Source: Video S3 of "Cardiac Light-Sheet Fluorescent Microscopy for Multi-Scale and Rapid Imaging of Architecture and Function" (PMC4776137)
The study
The authors build a tunable light-sheet fluorescence microscope for hearts of very different sizes, from live zebrafish embryos to cleared adult zebrafish and neonatal mouse hearts, and combine it with image-processing methods.

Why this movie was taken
It belongs to the functional imaging of living embryos, and is the temporally interpolated member of a before/after pair (Video S2 is before). It shows the heart of a live Tg(cmlc2:gfp) embryo, probably about 100 hours post fertilization, the age given in the accompanying text. GFP (green) marks heart muscle cells. Embryos were anaesthetised in tricaine, kept clear with PTU and held in low-melt agarose. Single panel, apparently one optical plane. The camera recorded each plane at about 100 frames per second, 300 frames per plane; the time between frames after interpolation is not stated and no clock is printed. Scale bar 50 µm.

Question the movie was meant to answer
How do the GFP-labelled heart walls move and change shape over time in a live embryo, when viewed in a temporally interpolated sequence?

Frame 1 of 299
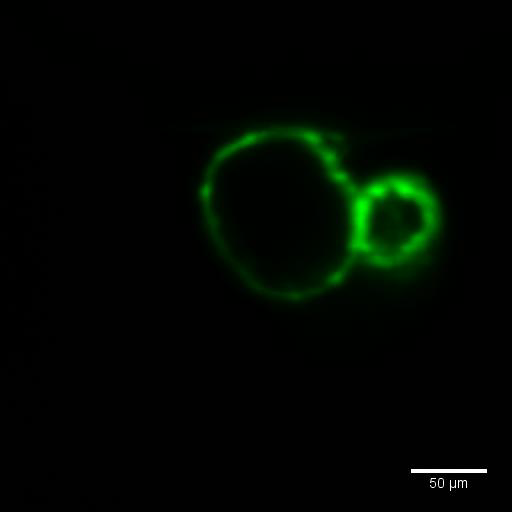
This is the two-chambered heart of a living zebrafish embryo. The cmlc2 promoter drives GFP in heart muscle cells, so only the myocardium shows; blood, endocardium and valve leaflets are unlabelled and the lumens look dark. The large, thin-walled chamber is probably the atrium, and the small chamber with the thick, bright wall probably the ventricle. In zebrafish generally, pacemaker cells at the inflow end start each beat: the atrium contracts and pushes blood through the atrioventricular canal, conduction slows there, and then the ventricle ejects into the outflow tract. The movie follows how the two walls move through this cycle, in one plane, with interpolated timing.

At this moment the atrium appears filled and the ventricle contracted. The atrial myocardium is stretched into a thin shell about 100 to 110 µm across, with brighter spots that may be thicker cell bodies. The ventricular myocardium forms a ring about 60 µm across around a narrow lumen, its inner face uneven, perhaps from bunched muscle cells or early trabeculae. The walls meet in a bright band, with no open canal in this plane. A section near the edge of the ventricle could also look small and thick, so its later motion must confirm systole.

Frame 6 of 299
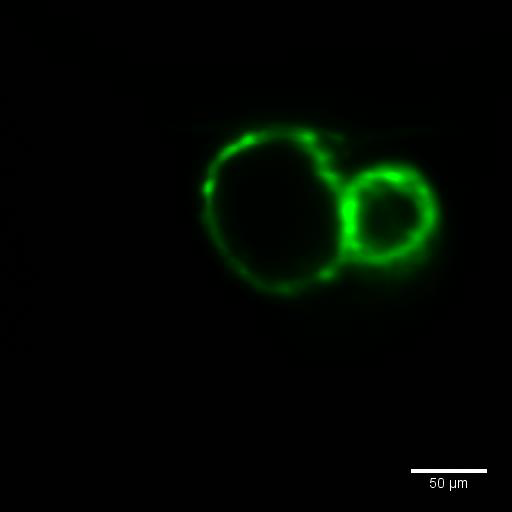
The ventricle is relaxing and starting to fill while the atrium gets smaller, so the heart is probably entering ventricular diastole. The ventricular ring widens from about 57 to 66 µm, its lumen opens, and its wall thins and smooths as the bunched muscle on the inner face spreads out. This supports the earlier reading of systole. In relaxing cardiomyocytes generally, calcium is cleared from the cytoplasm and myosin releases actin, letting the wall be stretched.

The wall between the chambers moves about 7 µm toward the atrium, while the far ventricular wall barely moves, so the ventricle is expanding rather than just shifting. The atrium narrows by about 10%. Its far wall moves in only about 1 to 2 µm, but its floor rises by about 4 µm and its wall brightens away from the junction. The ventricle cannot push those regions inward, so atrial contraction is probably already helping to fill it; in zebrafish larvae ventricular filling depends largely on atrial contraction (PMC8771564). Recoil and passive filling may add to it. Blood flow is inferred, and tissue crossing the plane could contribute. The junction's brief broadening looks like interpolation blending, not muscle thickening.

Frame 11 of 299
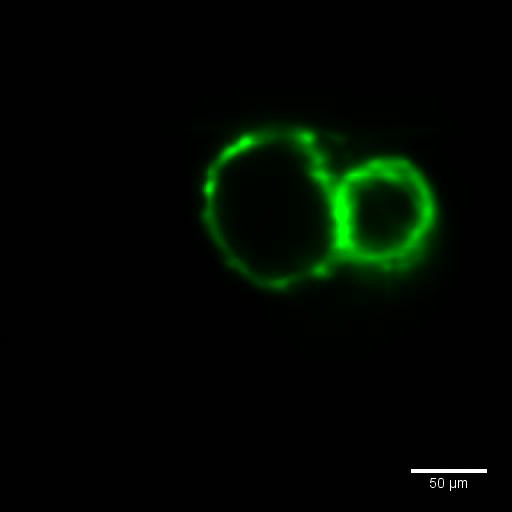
The ventricle keeps filling and the atrium keeps emptying, so the heart is still in ventricular diastole. The ventricle grows from about 66 to 73 µm along the junction but only slightly across it. The junction shifts another 5 µm or so toward the atrium, and the ventricular lumen opens mainly on that side.

The atrium narrows by about 6 µm, and its free wall away from the junction also moves in by about 3 µm, while the far wall stays nearly still. The far wall brightens further, as shortening, thickening muscle would, although tissue entering the plane could do the same. Together these make active atrial contraction more likely than before. In contracting atrial muscle generally, calcium-triggered myosin pulling shortens the cells and pushes blood into the relaxed ventricle.

The ventricular roof now shows two layers, an outer contour bulging past an inner band. The uninterpolated recording of this beat has a single roof before and after this moment, so the double contour is two wall positions blended, not compact muscle plus a trabecula. The blending also spreads each real step evenly over about six frames, so the pace is not a reliable contraction speed.

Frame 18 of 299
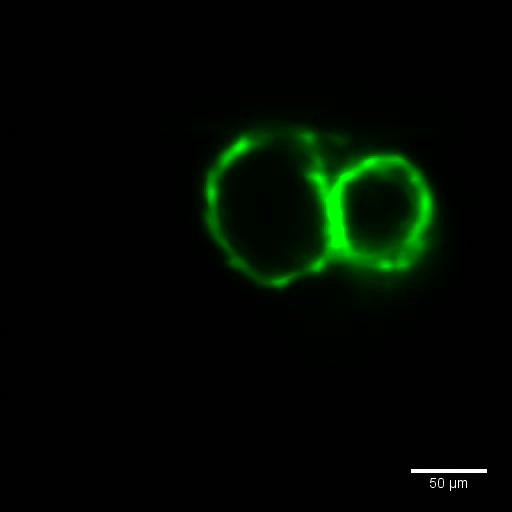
The ventricle continues diastolic filling as the atrium empties into it, probably now by active atrial contraction. The ventricular lumen lengthens along the junction from about 45 to 51 µm and widens across it by about 3 to 4 µm, while the ventricle's outer contour grows by a similar 3 to 4 µm each way. Its wall becomes a thinner, smoother band, as expected when relaxed muscle is stretched.

The junction moves another 4 µm or so toward the atrium. The ventricle's far wall follows by about 2 µm, so part of this shift is the ventricle being drawn toward the atrium. The atrium narrows from about 85 to 79 µm, and its far wall, nearly still before, now moves in by about 2 µm and is brighter than at any earlier frame. Inward motion from both sides with a thicker-looking wall favours atrial muscle shortening, though passive emptying remains possible.

The layered ventricular roof becomes one band: the inner layer fades as the outer brightens almost in place, as blending of two wall positions would do.

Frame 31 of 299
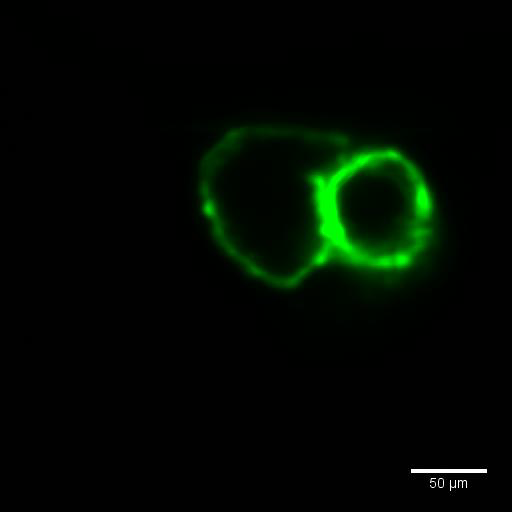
The atrium empties to its smallest section at about frame 24 and then begins to relax and widen, while the ventricle reaches its fullest state. After frame 24 the upper far atrial wall swings outward by about 10 µm and the roof bows out, so by the end the atrial section is larger again than at frame 18. The atrial wall, brightest near frame 21, dims by about a third, as lengthening, thinning muscle would. The lower far side and the floor still move inward by a few micrometres, so relaxation probably starts in the upper wall.

The ventricular outline still expands slightly. Its roof moves out by about 3 to 4 µm and the opposite wall follows by about 2 µm, so part of this is displacement. The atrium therefore starts to widen before the ventricle shortens, so junction pulling cannot explain this first step.

The atrial edge beside the ventricle fades, leaving a short muscular spur below a faint roof that now reaches over the ventricular shoulder. The lumen appears open there, possibly toward the atrioventricular canal, though no valve or flow is visible. Rotation or tissue crossing the plane could contribute, and the dimmer roof may be stretched or obliquely cut, so it does not show GFP loss.

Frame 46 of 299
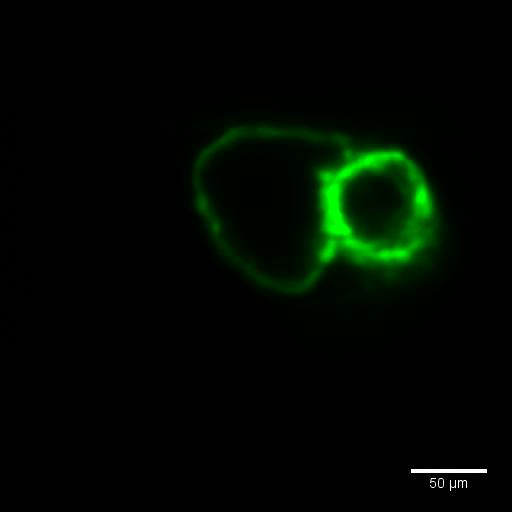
The ventricle has probably passed end-diastole and is starting to contract, while the atrium continues to relax and refill. The ventricular lumen narrows from about 49 to 46 µm across the junction and from about 54 to 47 µm along it. The lower wall rises by about 4 µm and the upper wall drops slightly. The muscle thickens inward, most clearly on the side away from the atrium, as expected when cardiomyocytes shorten, though hazy signal there could be oblique wall entering the plane.

The atrium widens from about 76 to 84 µm: its far wall moves out, its floor descends, and the junction shifts about 4 µm toward the ventricle. The atrial wall smooths and its bright spots dim, consistent with stretching. Ventricular shortening may now pull the junction and help draw blood into the atrium, although flow is unseen.

The opposite changes in the chambers support the original atrium and ventricle assignment.

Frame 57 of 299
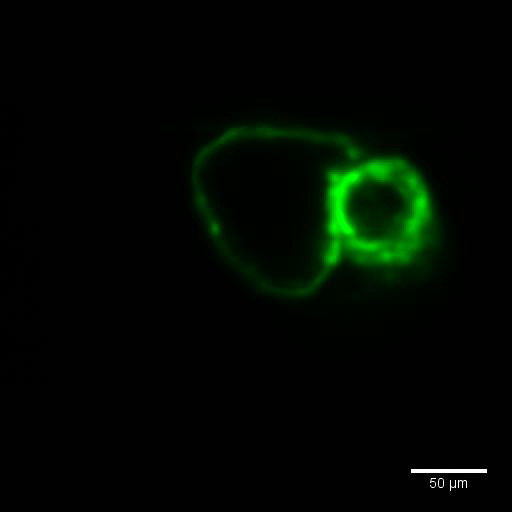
The ventricle continues systole as the atrium refills, which makes the contraction I proposed at frame 46 more secure. The ventricular lumen narrows from about 45 to 40 µm in both directions. The roof descends by about 5 µm and the junction follows the contraction inward by about 4 µm, while the far wall hardly moves. The lower outer edge stays put or sinks slightly as muscle extends into the lumen, so the wall thickens. Shortening cardiomyocytes would do this because their volume is nearly constant, though oblique wall entering the plane could add to it.

The lower ventricular wall shows inner and outer bands. The uninterpolated recording has the same two bands at this phase, so they are not a product of blending. They may be compact wall with bunched muscle or trabeculae inside it, or wall cut obliquely.

The atrium widens from about 82 to 88 µm, mostly at the junction, and its floor drops by about 3 µm. The thin wall is probably relaxed and being stretched by inflow, helped by the junction's retreat; the flow itself is unseen.

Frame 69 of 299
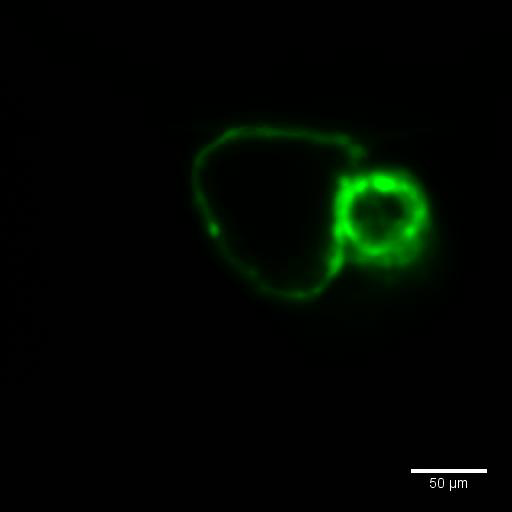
The ventricle is still in systole, and the atrium is now enlarging almost entirely because the ventricle pulls their shared junction away. The ventricular lumen shrinks from about 39 to 32 µm along the junction and by about 5 µm across it. Its roof descends steadily by about 8 µm, while the lower inner face also sinks by about 3 µm, so part of the motion is displacement or rotation of the whole chamber. One roof patch compacts and brightens, as bunching cardiomyocytes would, although tissue entering the plane could do the same; this is too quick to be new GFP.

The lower inner band moves smoothly with the lumen, as a real inner muscle layer would.

The atrium widens from about 88 to 95 µm while its far wall stays still, fitting a relaxed reservoir filled with the junction's help. The muscle gap between atrial roof and ventricular shoulder widens, but whether it is the atrioventricular canal remains unclear.

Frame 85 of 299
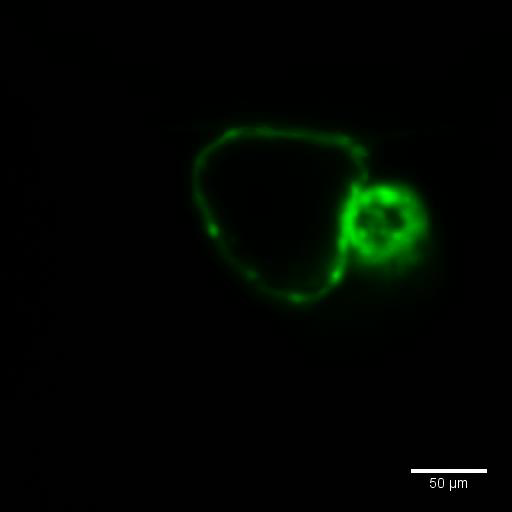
The ventricle is approaching end-systole, as its muscle closes in on the lumen while the atrium stays filled. The ventricular roof descends by another 7 µm or so, the lower outer edge moves much less, and the lumen narrows by roughly 5 µm along its width. The wall away from the atrium thickens inward, and from about frame 77 faint signal in the lumen resolves into strands and knobs that divide the cavity. These are probably early trabeculae drawn together by shortening cardiomyocytes, although the wall of a shrinking chamber rising into the plane could look similar. The two lower bands largely merge.

The junction retreats further, most at its upper end (about 8 µm), while the atrial far wall stays still, so the atrium still enlarges mainly on that side. A thin muscular strip now links the atrial roof to the ventricular shoulder. This makes the earlier gap less likely to be a lasting atrioventricular opening in this plane; the strip is muscle, not a visible valve. Atrial floor spots sharpen despite the stretch, so their earlier dimming was not a reliable sign of stretching.

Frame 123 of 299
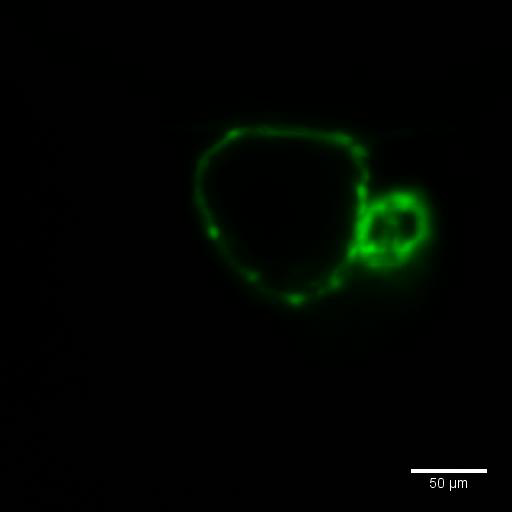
The ventricle passes through end-systole and is perhaps just starting to relax, while the atrium reaches its fullest state so far. Up to about frame 104, the ventricular section tightens and strands cross its lumen. The strands then dim, the dark spaces enlarge, and the wall away from the atrium thins from roughly 14 to 9 µm. Thinning muscle suggests early relaxation, but the outer contour is still about 6 µm narrower than at frame 85 and the lumen is not clearly wider overall. The roof and floor both sink by about 5 µm, so displacement or rotation bringing a different section into the plane could equally clear the cavity.

The junction retreats about another 10 µm, widening the atrium to about 108 µm, and has not yet turned back as it should once the ventricle refills. The stretched atrial wall stays continuous beside the ventricular shoulder, with no open canal here. Inner knobs separate again from the lower outer wall, supporting trabeculae or an inner muscle layer.

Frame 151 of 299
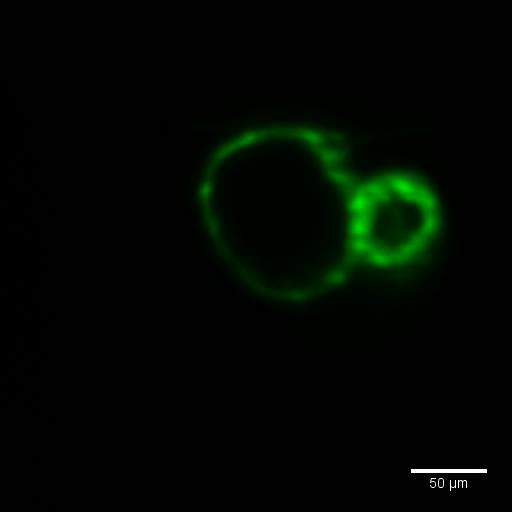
The ventricle is now clearly relaxing and the atrium has started to shrink, so the heart is entering the next diastole, probably with atrial contraction under way. Relaxation starts gently: the ventricular inner folds spread and merge with the floor by about frame 137, and the lumen deepens downward, but the outer contour stays close to its smallest. The strands in the lumen fade later, as expected if trabeculae are pulled apart. The outer contour then grows quickly, mostly after frame 146, from about 50 to 58 µm wide, and the roof lifts. This supports the tentative relaxation at frame 123.

The atrial shoulder beside the ventricle folds inward from about frame 137, before the junction moves noticeably toward the atrium and before the ventricle expands much. By the end the roof looks thicker and the atrium has narrowed from about 110 to 100 µm. Active muscle shortening fits this better than ventricular pushing. The order fits zebrafish larvae, where ventricular filling depends largely on atrial contraction (PMC8771564), though tissue crossing the plane could contribute. The ventricular wall looks thicker despite filling, probably from blending. Both chambers now resemble the opening frames, suggesting roughly one full beat.

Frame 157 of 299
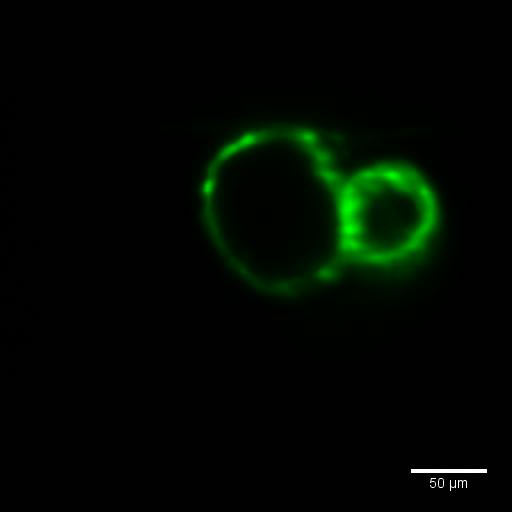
The ventricle keeps relaxing and filling while the atrium empties, so diastole continues with atrial contraction probably under way. The ventricular section grows from about 61 to 67 µm across the junction, and its lumen widens from about 33 to 40 µm. The roof lifts by about 5 µm and the junction moves about 7 µm toward the atrium, while the far wall barely shifts, so the chamber is expanding rather than just moving.

The atrium narrows from about 98 to 90 µm. Its floor rises by about 4 µm and its far wall moves in by about 2 µm, where wall patches brighten. Inward movement away from the junction favours shortening atrial muscle, although passive emptying or tissue crossing the plane could contribute.

The ventricular wall sharpens and thins around frame 153 before doubling at the roof, which supports blending as the cause of its earlier thickness. These changes closely repeat those of frames 1 to 6, strengthening the one-beat reading.

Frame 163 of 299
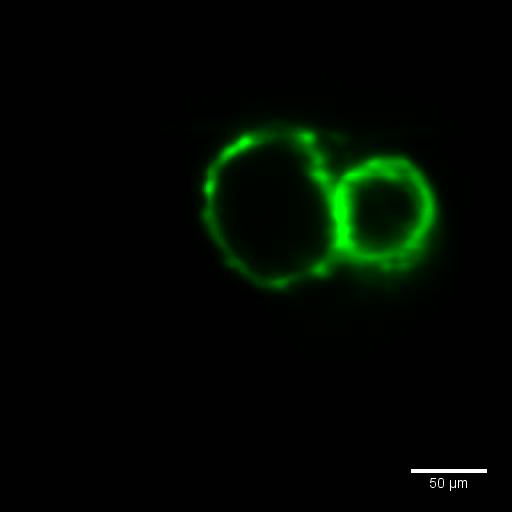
The ventricle is still filling in diastole while the atrium empties into it, probably by active contraction. The ventricular lumen widens across the junction from about 40 to 44 µm and its roof rises by about 4 µm. The junction moves about 4 µm toward the atrium and the far ventricular wall follows by about 2 µm, so the chamber is both enlarging and being drawn that way. Muscle at the junction compacts into a narrower, smoother band as the knobs on its ventricular face flatten, as expected when relaxed trabeculae or bunched cells are stretched.

The atrium narrows from about 89 to 83 µm and its floor rises by about 4 µm. Its floor and far wall sharpen and brighten, which fits shortening, thickening muscle but could also reflect tissue crossing the plane.

The ventricular roof and floor look double. At the roof, the inner band fades as the outer brightens almost in place, favouring blending, while the small outer knobs below the floor could be muscle entering the plane.

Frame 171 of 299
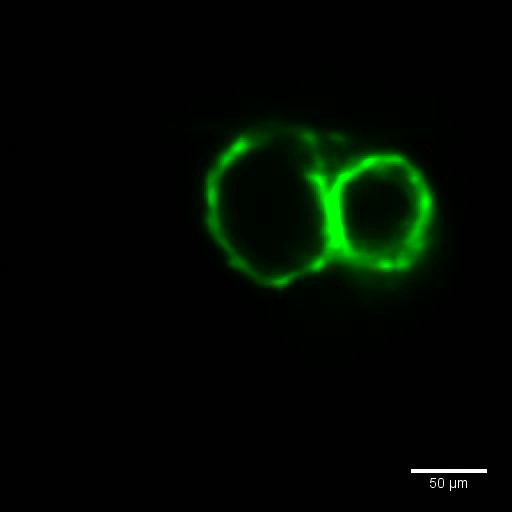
The ventricle is nearing its fullest state as the atrium keeps emptying, so this is probably late diastole with atrial contraction still under way. The ventricular lumen widens across the junction from about 44 to 48 µm and lengthens along it to about 54 µm, while the roof thins to a single smooth band, as relaxed muscle does when stretched. The junction moves about 4 to 5 µm toward the atrium and the far ventricular wall follows by about 2 µm.

The atrium narrows by about 7 µm, mostly at the junction. Its far wall still creeps inward and is about as bright as at its brightest in the first beat, but its floor has almost stopped rising, so shortening may be waning there. Beside the ventricle, the atrial roof dims and a short muscular spur reappears as at frame 31, which suggests a shape tied to the beat's phase rather than random drift.

On the ventricular floor, the inner band fades as the outer knobs brighten almost in place. A single uninterpolated frame of this phase shows the band and the knobs together, so both are real muscle signal; the knobs are probably an outer stretch of wall coming into the plane as the chamber expands.

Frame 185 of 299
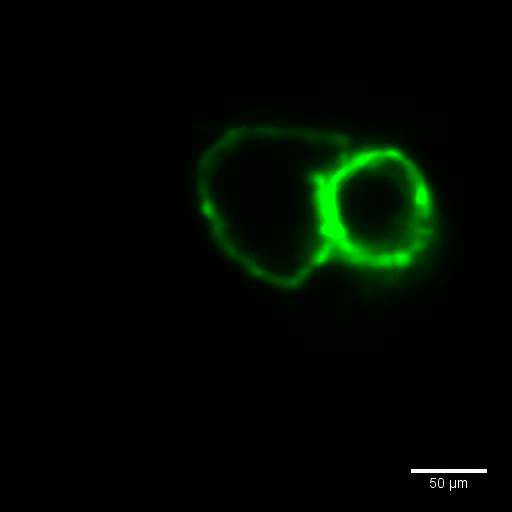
The ventricle is reaching its fullest state, at about end-diastole, while the atrium has stopped contracting and begun to relax. The atrial section is smallest at about frame 175 and is then about a third larger by the end, while the ventricle still expands slightly. The junction shifts about 4 µm toward the atrium. The ventricular roof rises by about 4 µm and the floor by somewhat less, so that vertical motion is mostly displacement.

The upper far atrial wall bows out by about 10 µm, more than offsetting the junction's advance, while the floor on the lower far side still rises by about 5 µm. The atrial roof now stretches over the ventricular shoulder, leaving the muscular spur below. Relaxation starting in the upper wall could do this, but rotation or tissue crossing the plane remain possible. The wall dims sharply after its brightest moment near frame 171, which fits stretching without proving it.

This repeats the shape at frame 31, one beat earlier, so it belongs to the beat. The atrium again widens before the ventricle shortens, so this first refilling step does not depend on the ventricle's pull. Blending hides the real speed.

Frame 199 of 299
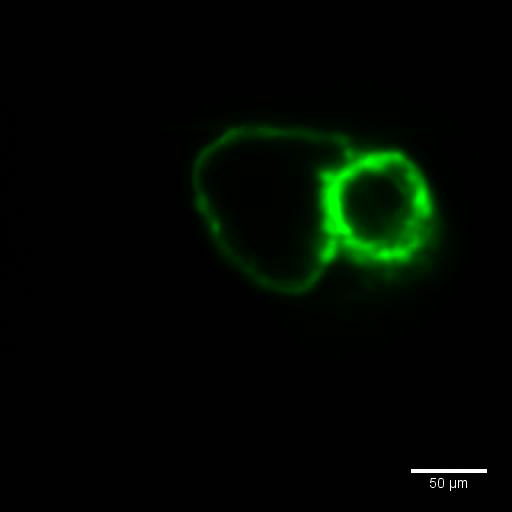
The ventricle has probably passed end-diastole and begun its next contraction, while the atrium continues to relax and refill. The atrial far wall moves outward before the junction turns back, and the ventricular wall clearly thickens inward only near the end. Atrial relaxation leading ventricular shortening fits the delayed conduction between chambers described for zebrafish, though interpolation prevents precise timing of the delay.

The ventricular lumen narrows from about 49 to 45 µm across the junction and from about 52 to 45 µm along it. The floor rises first and the roof drops later, so the early rise may be displacement. The inner face becomes lumpier, most visibly away from the atrium, as expected when cardiomyocytes and any trabeculae bunch, although oblique wall could enter the plane.

The atrium widens from about 76 to 84 µm and its floor descends by about 4 µm, fitting stretch by unseen inflow and the retreating junction. This closely repeats frames 31 to 46 one beat later, so the coupled change recurs from beat to beat.

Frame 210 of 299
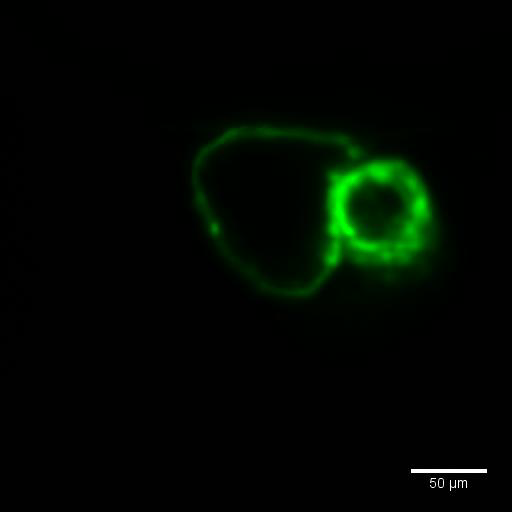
The ventricle continues its second recorded systole while the relaxed atrium refills, confirming the contraction that seemed to begin by frame 199. The ventricular lumen narrows from about 44 to 39 µm across the junction and from about 45 to 37 µm along it. The roof descends by about 5 µm, but the far wall stays almost still and the lower outer edge sinks slightly. Muscle fills inward on the lower side away from the atrium, as expected when shortening cardiomyocytes thicken, although oblique wall could add to the haze.

The atrium widens from about 84 to 89 µm, nearly all through the junction's retreat, and its floor drops by about 3 µm. With its far wall still, the atrium is probably a passive reservoir pulled open by ventricular shortening. The atrial roof's end also separates from the ventricular shoulder as that shoulder descends.

On the ventricular floor, outer knobs dim while the inner band persists. This repeats the layering at frame 57, and the uninterpolated recording shows it in this beat too, so it is real muscle signal that returns with the phase. Trabeculae and obliquely cut wall would both do that.

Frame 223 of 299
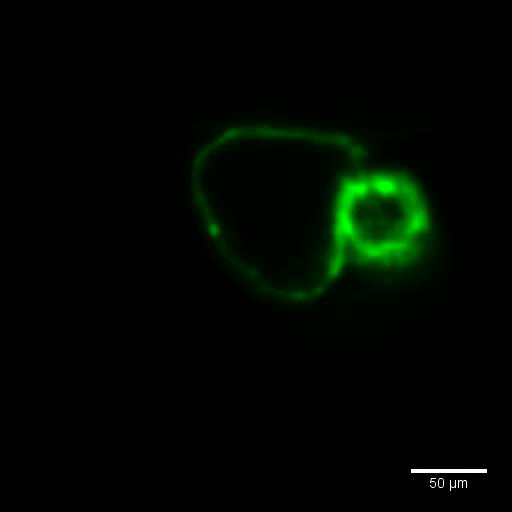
The ventricle continues its second recorded systole, and the relaxed atrium enlarges as their shared junction is pulled away. The ventricular lumen shrinks from about 38 to 32 µm along the junction and from about 37 to 33 µm across it. The roof descends steadily by about 8 µm while the lower outer edge and far wall hardly move, so this is real shortening rather than a shift of the whole chamber. Scattered roof and far-wall spots gather into compact bright knobs, as bunching cardiomyocytes would, and faint signal begins to appear in the lumen, perhaps trabeculae closing in or wall entering the plane.

The atrium widens from about 89 to 95 µm with its far wall still. The muscular tail at the lower junction slides down by about 8 µm and lengthens, probably under tension from the contracting ventricle. On the ventricular floor, the inner band sinks by 2 to 3 µm and blurs into the outer layer.

This matches frame 69, about 154 frames earlier, so the ventricle's pull on the atrium recurs each beat.

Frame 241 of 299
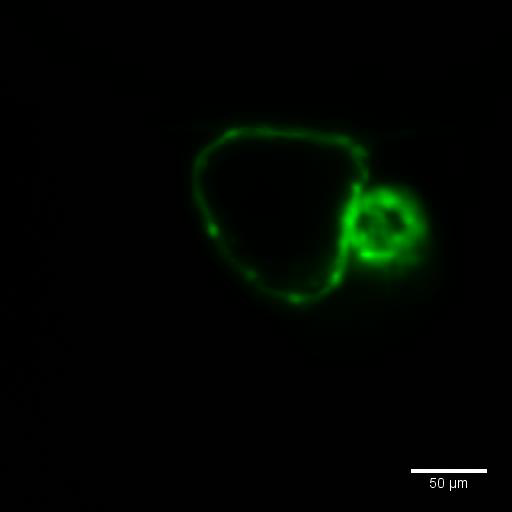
The ventricle is approaching end-systole for the second time, closing in on its lumen while the relaxed atrium stays filled. The ventricular roof descends steadily by about 9 µm while the lower outer edge barely moves, and the lumen shortens along the junction from about 32 to 27 µm. From about frame 232, faint signal in the cavity resolves into a strand and knobs that divide it. Reappearing at the same phase as in the first beat, these look like anatomy that belongs to the contracted state, probably early trabeculae drawn together, though a wall rising into the plane each beat would also recur.

The junction's upper end retreats about 7 µm and its lower end much less, so the junction tilts as it is pulled. The thin strip linking atrial roof to ventricular shoulder becomes visible again, with no open canal in this plane.

The roof knobs dim despite continued contraction, so their brightening at frame 223 was weak evidence for bunching cardiomyocytes; tissue moving through the plane probably contributed.

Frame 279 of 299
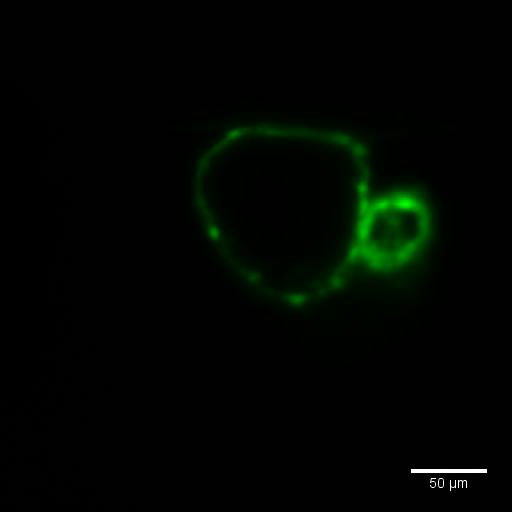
The ventricle passes through its second end-systole and may just be starting to relax, while the atrium is close to its fullest. The strands crossing the ventricular lumen persist to about frame 266 and then dim, and the wall away from the atrium thins from about 15 to 10 µm. Both fit muscle letting go, but the outer contour is about 4 µm narrower, both roof and floor have sunk by about 3 to 5 µm, and the far wall has moved about 5 µm away from the atrium. Rotation or sliding through the plane could therefore clear the cavity just as well.

The junction retreats about 8 µm at mid-height and more lower down, removing the tilt noted at frame 241. The atrial wall below it thins into an angled strip, probably stretched between the ventricle and the atrial floor.

The upper far atrial wall moves in by about 2 µm or slightly more, perhaps the first hint of atrial contraction, though the shift is small and the section as a whole is not yet shrinking. The state closely repeats frame 123, one beat earlier.

